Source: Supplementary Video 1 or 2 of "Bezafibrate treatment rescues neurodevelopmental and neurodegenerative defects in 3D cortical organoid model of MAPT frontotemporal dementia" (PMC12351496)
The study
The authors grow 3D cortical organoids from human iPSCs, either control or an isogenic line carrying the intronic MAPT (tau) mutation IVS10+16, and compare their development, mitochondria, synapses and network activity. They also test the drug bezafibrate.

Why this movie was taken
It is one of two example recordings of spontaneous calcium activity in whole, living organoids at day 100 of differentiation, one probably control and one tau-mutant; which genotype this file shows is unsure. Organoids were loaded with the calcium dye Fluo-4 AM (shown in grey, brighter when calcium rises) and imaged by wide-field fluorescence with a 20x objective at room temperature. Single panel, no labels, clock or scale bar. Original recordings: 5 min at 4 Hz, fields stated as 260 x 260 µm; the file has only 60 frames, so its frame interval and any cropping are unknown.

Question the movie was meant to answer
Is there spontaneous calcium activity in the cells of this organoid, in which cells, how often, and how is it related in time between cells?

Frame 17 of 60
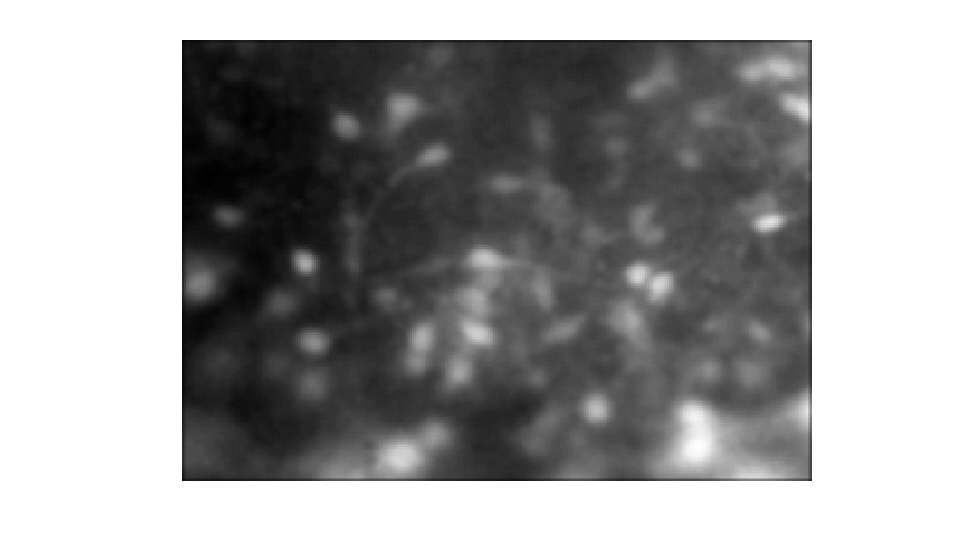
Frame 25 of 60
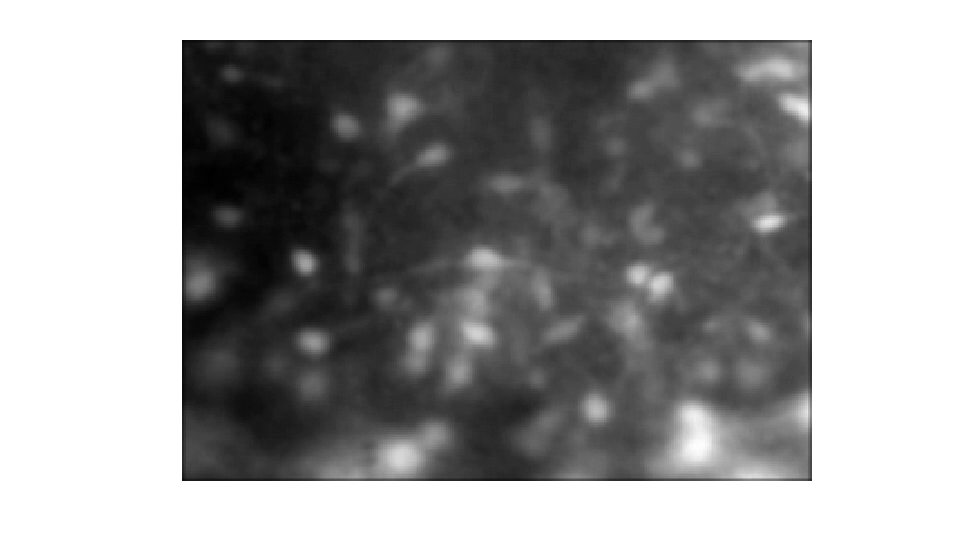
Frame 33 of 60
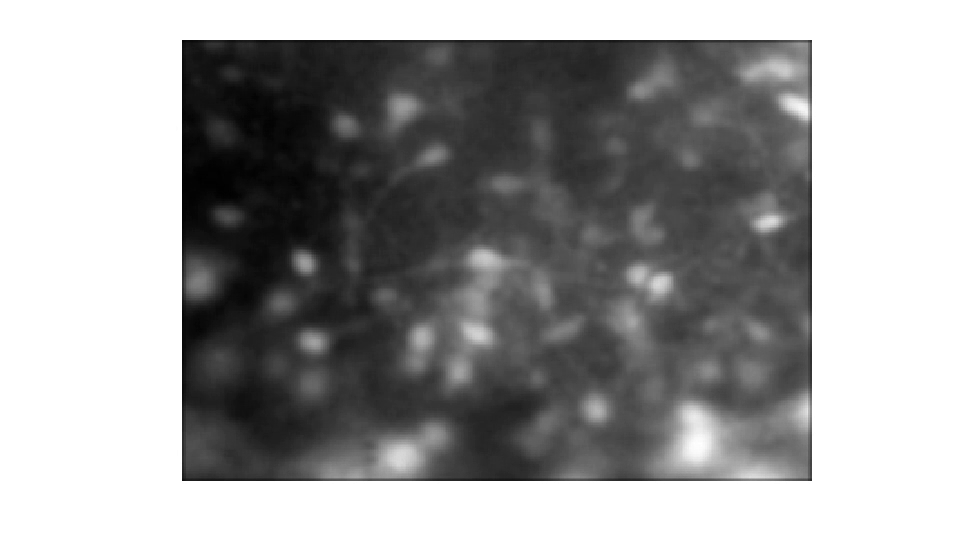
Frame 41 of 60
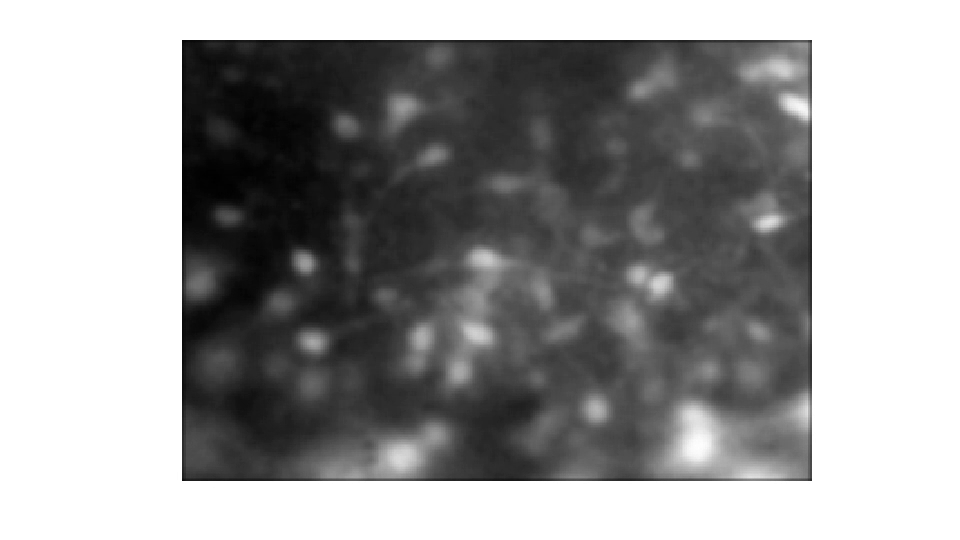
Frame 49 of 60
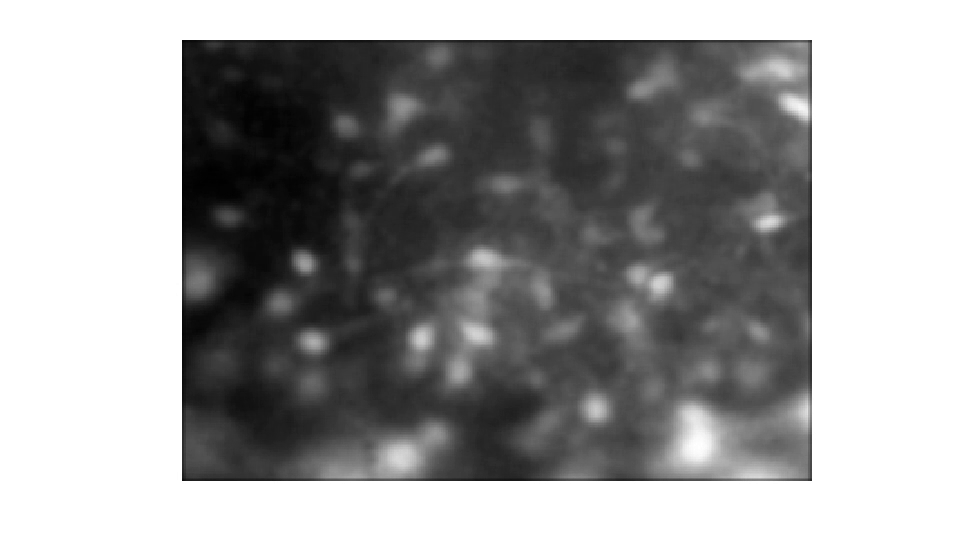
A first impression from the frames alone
A nearly invisible cell builds calcium in a staircase to a lasting plateau. The soma is almost absent at frame 1, clear at 11, fades by 25, returns, and stays bright from 48 to 60 at more than twice its baseline. Early rises clear well, but later ones start before recovery and end in a plateau. So supply and clearance change balance within one recording. Inference: burst rate rises, or extrusion or mitochondrial uptake weakens. The second is of interest because the study concerns mitochondria and tau, but genotype here is unknown. A failing cell losing calcium control, or light stress, could look the same.

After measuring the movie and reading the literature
One control-organoid cell stacks calcium pulses into a plateau
In a recording that matches the paper's healthy-control field, one dim cell fires seven calcium steps that fade at an unchanged rate until frame 45 and then stays bright to the end, and the movie cannot tell whether that last plateau comes from more calcium entering or less being removed.

One question matters most, and the movie cannot answer it: does calcium stay high at the end because more enters, or because less is removed? Models with normal, halved, quartered or no removal after frame 46 all fit within the noise. What follows is narrower.

The cell is real. A dim soma at x=279, y=303 rests for nine frames, jumps at 11 and 16, fades to a low at 26-27, steps up at 28, 33, 36 and 38, fades until 45, jumps at 46 and reaches a smooth plateau at 51-60. It rises from 16 to 72 display units above its surroundings, with noise of 1.1. The display offset is unknown, so the doubling is not a fractional calcium change. Drift, focus, scatter and clipping do not explain it.

The proposed test was whether each pulse clears more slowly. With a fixed baseline it appears to, the time constant going from 6.1 to 9.0 frames. But later falls start brighter. Timed between the same two brightness levels, 4 of 4 falls take 1.6 to 1.8 frames, and the late/early rate is 1.02, range 0.79-1.30. Gradual failure of removal is thus unsupported through frame 45. A rising pulse rate is not shown either: two onsets, then four.

The tau-and-mitochondria angle weakens. Figure 3K's control still shows this field, so the cell is in control tissue. Published 10+16 neurons do hold a plateau and recover slowly, but after glutamate and in mutant cells. The source paper finds no genotype difference in decay time, and its mitochondrial figure contains no calcium data.

Two other cells in the field step up and keep 91% and 74% of their gain, the second already declining. None of 79 ROIs in the mutant-matched movie rises, and the same measurement recovers an injected copy at 15 of 15 sites. One field each says nothing about genotype.

The clock is unknown. Over five minutes, decays last 30-45 seconds, slower than the paper's neurons; over fifteen seconds, decays fit but the rate is far too high. On the slow clock, glial, dye-induced or light-stress responses remain plausible.

I conclude: overlapping pulses up to frame 45, about 85%; the same process with sustained input explaining the plateau, about 50%. It is a known kind of behaviour in one cell, of small interest. The authors' baseline correction would tend to hide it (inference).

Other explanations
1. Removal weakens gradually through the recording: about 5%. For: fixed-baseline tau 6.1 to 9.0. Against: 4 of 4 matched-level falls equal, ratio 1.02 (0.79-1.30).
2. Removal weakens or stops abruptly at frame 46: about 15%. For: fits as well as full removal; smooth plateau. Against: a steep fall in 38-45 immediately before; needs a sudden change coinciding with a new step. Not excluded; no mitochondrial signal.
3. Light stress, dye-induced response or a dying cell: about 15%. For: 31 of 115 ROIs gain more than 5 units; fluo-4 AM alone induced spikes of tens of seconds in SCN neurons (PMC2835761). Against: cells such as 222,130 and 360,170 rise and clear in the same field; 0 of 79 rose in the other movie. No death marker.
4. Slow glial or store-driven response: about 12%, mainly if frames are 5 s apart. For: Fluo-4 AM prefers glia, with large slow signals (PMC11727817). Against: steps rise in 1-2 frames. No marker.
5. Focus drift, scatter or display change: about 3%. Against: drift at most 0.1 px, stable neighbour widths, whole-field focus metric within about 2%, steps centred on the cell. A left-area sharpness index does rise by 19%, plausibly from the brightening cells (inference). The lower neighbour's ramp has 0 jumps.
6. Dye saturation may flatten the plateau, overlapping the others; not separable.

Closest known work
Nearest opened: PMC12086756 (passages). 10+16 MAPT neurons show a sustained calcium plateau and about half the recovery after glutamate. Same: plateau. Differs: evoked and in mutant cells; here spontaneous, in the control field, with unchanged falls until frame 45.
PMC8286258 (passages): slow rise and prolonged decay in MAPT 10+16 neurons after potassium. Differs: evoked, mutant. It cites Britti 2020 on tau and mitochondrial calcium efflux, not opened.
PMC11452489 (passages): in cultured neurons the somatic calcium signal grows with spike number and is larger for a spike on a plateau. Same: summing. Differs: seconds or less, electrical recording.
PMC2835761 (passages): Fluo-4 AM can induce spikes of tens of seconds. Differs: rat SCN slice, no staircase in the passages.
PMC11727817 (passages): Fluo-4 AM favours glia, with slow large signals; differs: mouse slices.
PMC6739638 (passages): individual and synchronised transients in organoid-derived networks; no plateau cell in the passages.
Left as new: only the particular trace, in one cell.

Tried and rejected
- Gradual slowing of removal: fixed-baseline and bleach-corrected fits favour it; matched-level crossing times and low saturation ceilings do not; Fmax 150 leaves part of the trend. Free-baseline fit of the last decay was not identifiable.
- Plateau removal test: run, uninformative. The constant-removal fit at tau 8 is therefore no evidence against failed removal in the plateau.
- Longer constant tau fits worse (rms 1.53 at 10, 2.07 at 12 frames).
- Rate increase: 2 versus 4 onsets, not shown.
- Correlation with the lower neighbour is 0.87, from a shared upward trend; it has no jumps.
- Focus, drift, scatter, clipping: rejected. Gaussian fits to the raw target were unreliable, so difference images were used.
- Other movie: its two jumping ROIs near the top right coincide with a MATLAB toolbar appearing, an artefact.
- Frame interval: not settled.

